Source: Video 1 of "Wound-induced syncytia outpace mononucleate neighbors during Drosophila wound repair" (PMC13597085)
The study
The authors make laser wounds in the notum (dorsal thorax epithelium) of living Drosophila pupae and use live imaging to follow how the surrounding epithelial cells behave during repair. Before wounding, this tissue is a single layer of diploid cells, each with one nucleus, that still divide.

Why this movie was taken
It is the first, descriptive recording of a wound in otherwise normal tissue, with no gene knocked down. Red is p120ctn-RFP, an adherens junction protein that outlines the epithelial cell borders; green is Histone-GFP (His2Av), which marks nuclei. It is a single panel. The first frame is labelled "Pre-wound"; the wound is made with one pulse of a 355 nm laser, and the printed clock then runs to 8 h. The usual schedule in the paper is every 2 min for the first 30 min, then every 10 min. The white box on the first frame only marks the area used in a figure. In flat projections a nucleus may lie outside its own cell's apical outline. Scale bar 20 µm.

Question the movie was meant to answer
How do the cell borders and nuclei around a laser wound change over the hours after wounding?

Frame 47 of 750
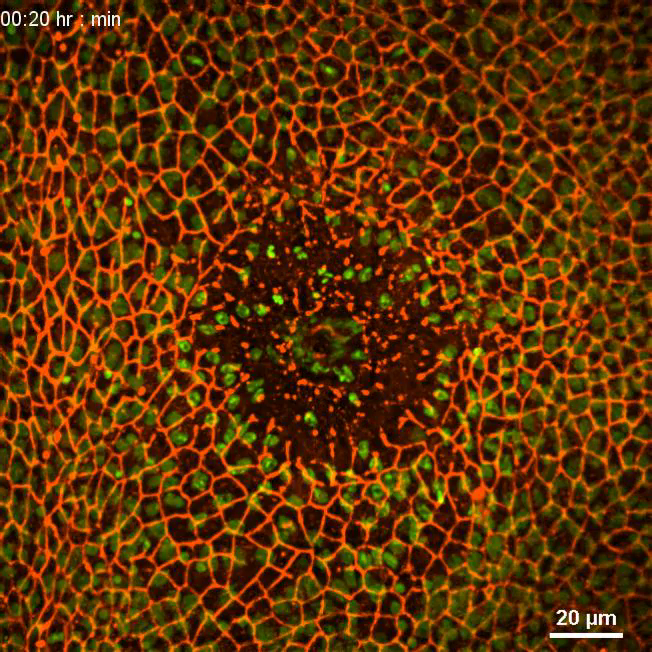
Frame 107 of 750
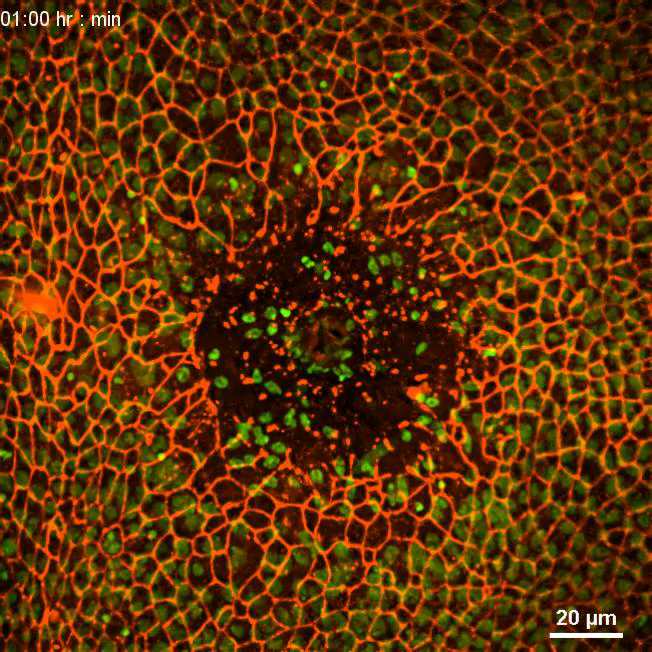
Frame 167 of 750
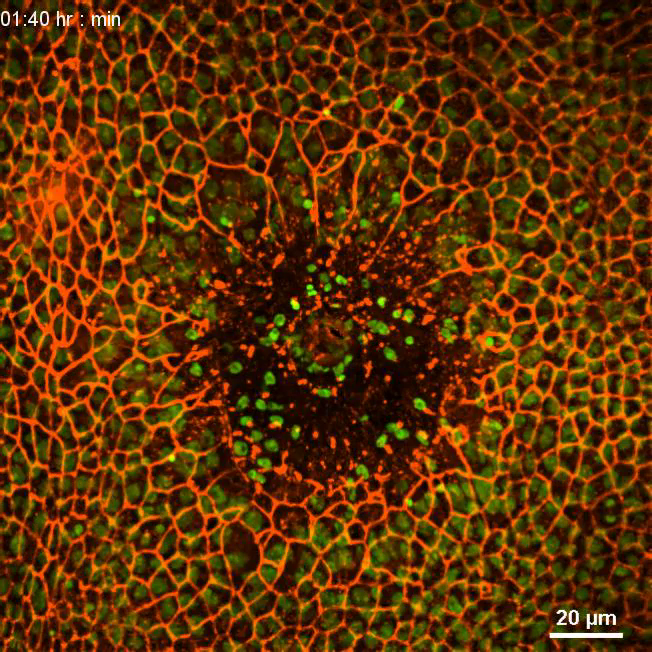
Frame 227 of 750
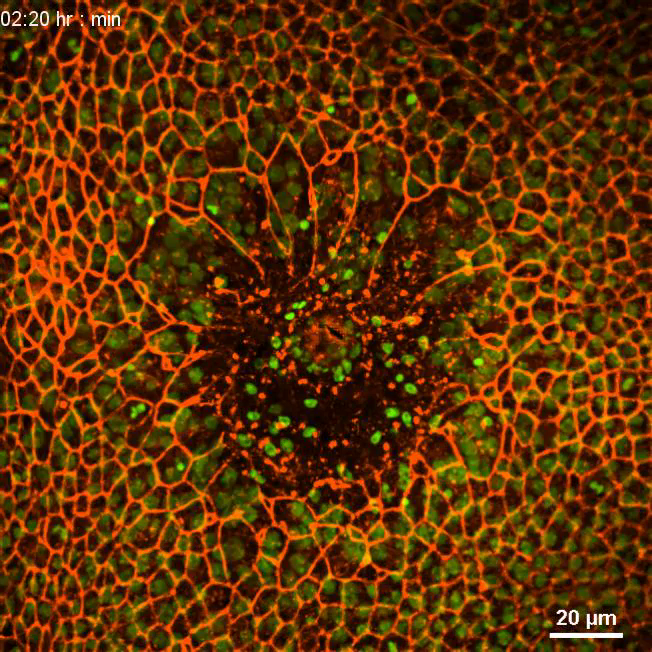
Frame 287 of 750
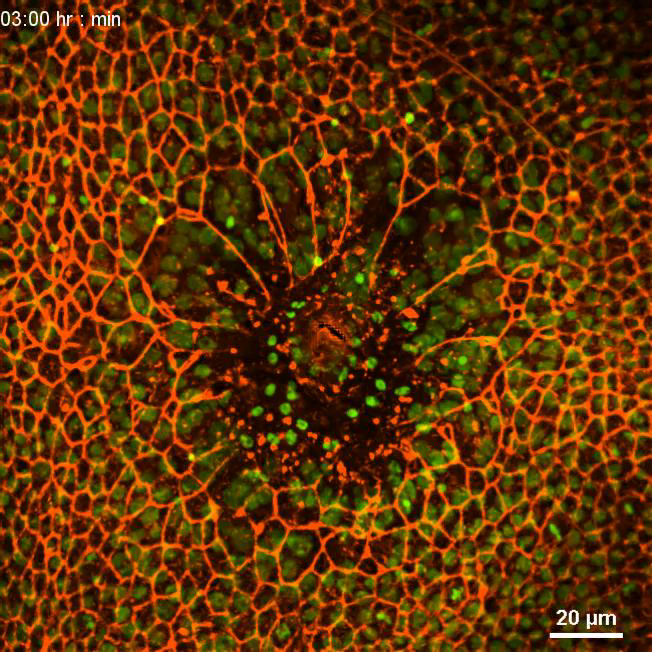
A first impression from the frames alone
Living cells near the wound come to share outlines, so large multinucleate units replace single cells. Seen: p120ctn borders thin to puncta, and about a dozen dim, round, interphase-looking nuclei lie inside one continuous outline by 2:20–3:00. Before wounding, this tissue is diploid with one nucleus per cell. Inference: cells fuse into syncytia during repair. Nuclei of near-normal size argue against one cell simply growing to fill the compartment. Projection offset between nuclei and apical outlines is the main alternative, because neither marker tests cytoplasmic continuity.

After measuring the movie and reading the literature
Skin cells around a wound fuse together
In the hours after one laser wound, neighbouring fly skin cells lose the borders between them and come to share outlines holding many nuclei, which is the main result of the paper this movie comes from.

What this movie cannot show comes first. Neither marker reports cytoplasm or full-depth membranes, so Video 1 alone cannot prove that nuclei in one outline share one cell. It is also one wound in one animal.

Before wounding, the fly notum is a sheet of small cells, nearly all with one nucleus per outline. After a laser pulse, borders at the wound margin break into dots and disappear. On the upper-left flank, stubs seen at 1:00-1:10 are gone by about 2:20, and roughly a dozen dim round nuclei then sit within one outline open only towards the wound. At 3:00 it covers 625 µm2, against about 30 µm2 for a typical distant cell.

The effect is local. At 32-65 µm from the wound, outlines with five or more nuclei go from 0 of 266 or 1 of 242 before wounding, depending on the border setting, to 8 of 254 or 9 of 159 at 3:00. At 70-88 µm there are none at any time. Two measurements went the other way. At 1:00, outlines with three or more nuclei were no commoner near the wound than far from it, so the automatic count supports the claim firmly only from 2:20. The total number of outlines fell at one setting but first rose at the other, so I do not use it.

Is it fusion? The sister movies, with one followed source cell each, say so. In Video 2, green in a receiving cell jumps from 77 to 251 by 00:02, more than in two unlabelled controls (49 to 106, 96 to 108), and then equals the donor at 00:20 and 00:28; the border between them is lost later. Early values are saturated and the tissue shifts, so the cell's identity rests on the authors' labels. Videos 3 and 6 show similar spread. Video 4 cannot test it. What triggers fusion is untested here.

The reader's argument from nuclear size is not supported: I could not measure it, and nuclei near such wounds gain about one extra round of DNA replication.

None of this is new. Video 1 is titled for syncytia, and the text gives 3-13 nuclei at 1 h and 6-20 at 2 h in the three largest. The authors raise the projection problem and junction loss without fusion, and answer with GFP-labelled cells: mixing came before border loss in 11 of 11 cases. I read the figures only through their legends, since no images were supplied. Wound syncytia with membrane breakdown were described in fly larvae in 2004. The finding is real, sensibly interpreted, and already the paper's headline.

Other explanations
1. Projection offset: nuclei seen outside their own apical outlines (about 4% as main cause; likely a real counting error). For: the paper warns of it; 7 of 242-266 near outlines already score 3 or more nuclei pre-wound, and at 1:00 near and far do not differ. Against: from 2:20 only near outlines reach 5 or more (7-12 vs 0), and borders visibly vanish.

2. Junction loss without fusion (epithelial-to-mesenchymal transition) (under 1%). Video 1 alone cannot exclude it. Against: GFP mixing before border loss.

3. Nuclear division without cell division, or one cell enlarging (under 1% as main cause). For: wounding adds about one S phase within 100 µm (PMC10943363). Against: borders between existing cells disappear.

4. Blood cells joining (under 1%): paper found no transfer in 6 of 6 wounds. I could not test it in Video 4.

5. Focus, drift or display artefact (under 1%): far cells in the same frames keep median size 30-33 µm2.

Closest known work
Nearest: PMC13597085 (source; opened, large parts read): same movie, same observation, same conclusion, plus the clonal GFP test the first reader asked for. Nothing is left as new.

PMC479041 (Galko and Krasnow 2004; passages opened): cells around larval puncture wounds fuse, membranes break into puncta, ten to more than 30 nuclei; differs in being fixed, post-mitotic larval tissue over 8-60 h.

PMC7860123 (passages opened): giant syncytia by fusion plus endoreplication in adult fly epithelium.

PMC10943363 (passages opened): same tissue and laboratory, nuclei reach about 8C near wounds; already states that these cells fuse into giant syncytia.

PMC11449448 (opened, word search only): pupal wing wounds; no match for syncytium, multinucleate or fusion.

Wang et al. 2015 (pupal epidermis syncytia): known only through the source paper's citation; not found in search.

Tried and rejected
A first watershed over-segmented (about 3,100 regions) and was discarded. The oriented-line version included wound-bed fragments, so I repeated it from 32 µm outward with two border settings; this removed the claim that total outlines fall and the claim of an excess of 3-nucleus outlines at 1:00. Automatic nuclear sizing failed: the median sat at the smallest blob allowed (2.36 µm) in every frame for near and far cells, so I make no claim on nuclear size and do not support the first reader's 'near-normal size' argument. Blob counts in a fixed polygon barely change (24, 22, 20). A first GFP reading used ROIs that did not follow the cells and was replaced by a check, where one control ROI was void.

